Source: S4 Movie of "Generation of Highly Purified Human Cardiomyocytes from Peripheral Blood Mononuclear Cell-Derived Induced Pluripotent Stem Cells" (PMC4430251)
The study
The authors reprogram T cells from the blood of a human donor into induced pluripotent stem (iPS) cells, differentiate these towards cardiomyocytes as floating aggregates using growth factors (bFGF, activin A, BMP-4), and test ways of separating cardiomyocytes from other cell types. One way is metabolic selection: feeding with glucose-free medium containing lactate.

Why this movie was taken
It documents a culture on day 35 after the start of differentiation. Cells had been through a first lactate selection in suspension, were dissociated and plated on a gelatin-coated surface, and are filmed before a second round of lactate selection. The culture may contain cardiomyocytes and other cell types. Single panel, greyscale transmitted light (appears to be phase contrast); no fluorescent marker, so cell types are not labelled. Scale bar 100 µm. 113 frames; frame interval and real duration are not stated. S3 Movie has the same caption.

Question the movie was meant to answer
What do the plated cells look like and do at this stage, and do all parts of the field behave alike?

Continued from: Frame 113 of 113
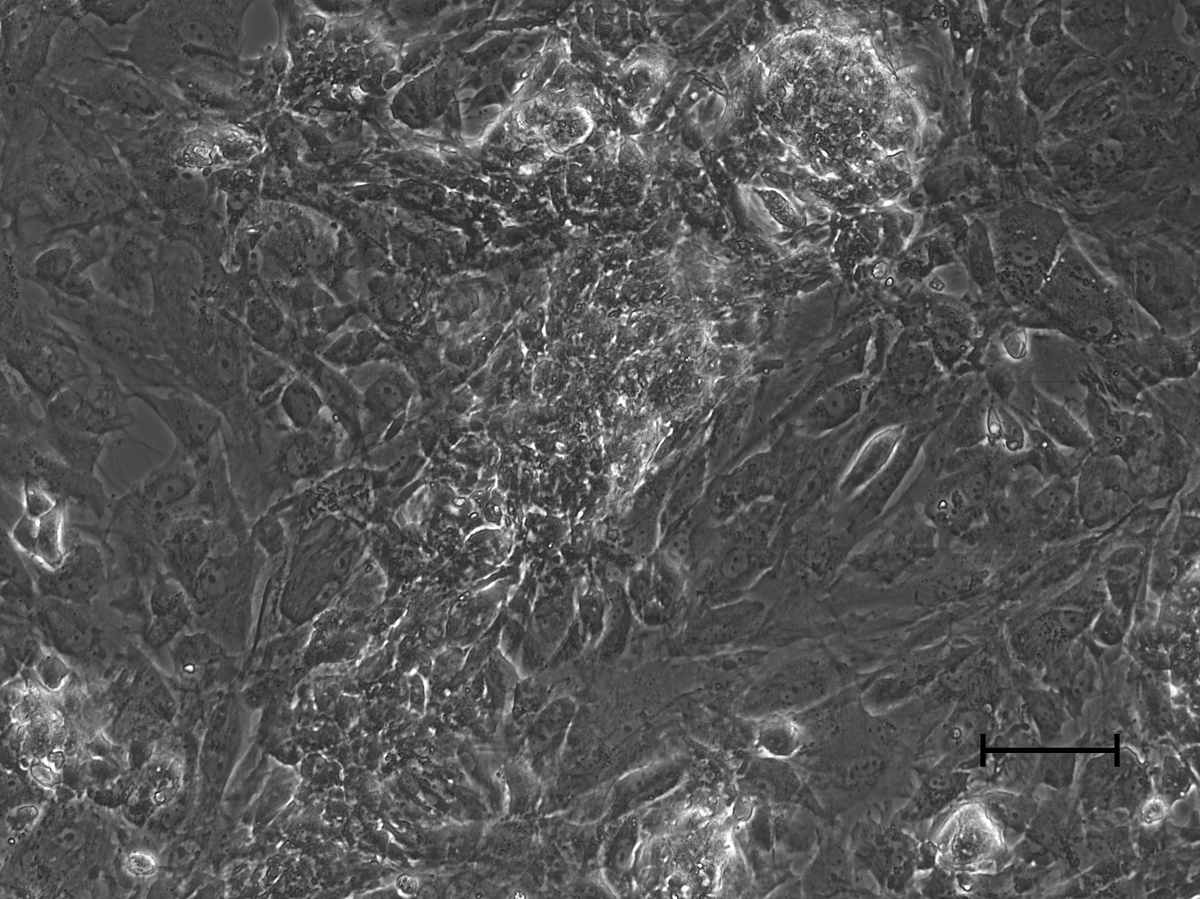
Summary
The compact tract, the large mound and the smaller separate mounds behave as one self-paced contractile system, probably cardiomyocytes. Presumably, action potentials trigger calcium release, sarcomeres shorten, and calcium removal lets the tissue recoil. Nine beats occur, starting at frames 6, 19, 31, 44, 56, 68, 81, 93 and 105. The cycle is very even, about 12.4 frames, and varies by only about a tenth of a frame. The real rate is unknown without the frame interval.

Each contraction rises in about one frame, holds the tract shortened for about three and is fully reversed after five or six; the rest of the cycle is diastole. The tract's ends move 4 to 6 µm toward its middle and the smaller mounds 1 to 3 µm. Frames 10 and 23 are close to complete relaxation, and at frames 88 and 113 the cells are back in nearly the architecture seen at frame 1. The tract pulls the adjoining sheet by about 2 µm at each beat; the nearby flat cells shift about half a micrometre, and the distant flat and spindle-shaped cells do not measurably move.

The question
The plated cells form packed, refractile clusters and a broad surround of flat and spindle-shaped cells, and they do not all behave alike. Every sizeable compact cluster in the field beats, all in step, while most flat cells stay still even during contractions. Frames 6–8, 19–20, 44–45 and 105–107 show contraction, frames 10, 23, 88 and 113 show rest or its near completion. The companion movie of the same stage (S3) also shows separate compact patches beating together among still flat cells.

The identity question is answered only partly. Beating strongly supports cardiomyocytes, but without markers the still cells could include quiescent cardiomyocytes as well as non-muscle survivors. The effect of a second lactate selection is not tested here.

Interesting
1. Mounds separated from the tract by tens of micrometres of nearly still flat cells start each beat within about 0.15 frame of it. Flat cells may relay excitation passively: in rat cultures, cardiac fibroblast bridges can carry activation up to 300 µm between cardiomyocyte strands (reviewed in PMC10538996). Thin cardiomyocytes or links outside the field could do the same. Confidence is high for the synchrony, low for the route. In the movie made after nine days of selection (S5), where much of the surface is bare, a thin process beats at its own slower pace from the main strand, as expected if bridges are lost, though it is another field. Voltage imaging of the flat cells, connexin 43 staining and cutting or photoablating a bridge would test this.

2. The smaller mounds contract for less time than the tract (about 2.4 to 3.2 frames at half height, against 3.3 to 3.7), despite a shared start. Shorter action potentials, faster calcium removal or lighter mechanical load could explain it. Confidence is high for the difference, low for the cause. Paired calcium and voltage imaging, with and without myosin inhibition, would separate them.

3. One dominant pacemaker probably drives the field (moderate confidence), but the movie cannot locate it, because no spread of onset is resolved. Fast optical mapping could locate it, and blocking pacemaker current (ivabradine) or ryanodine receptors would test its mechanism. Troponin T and vimentin staining of the filmed field would show whether the still cells are non-muscle.

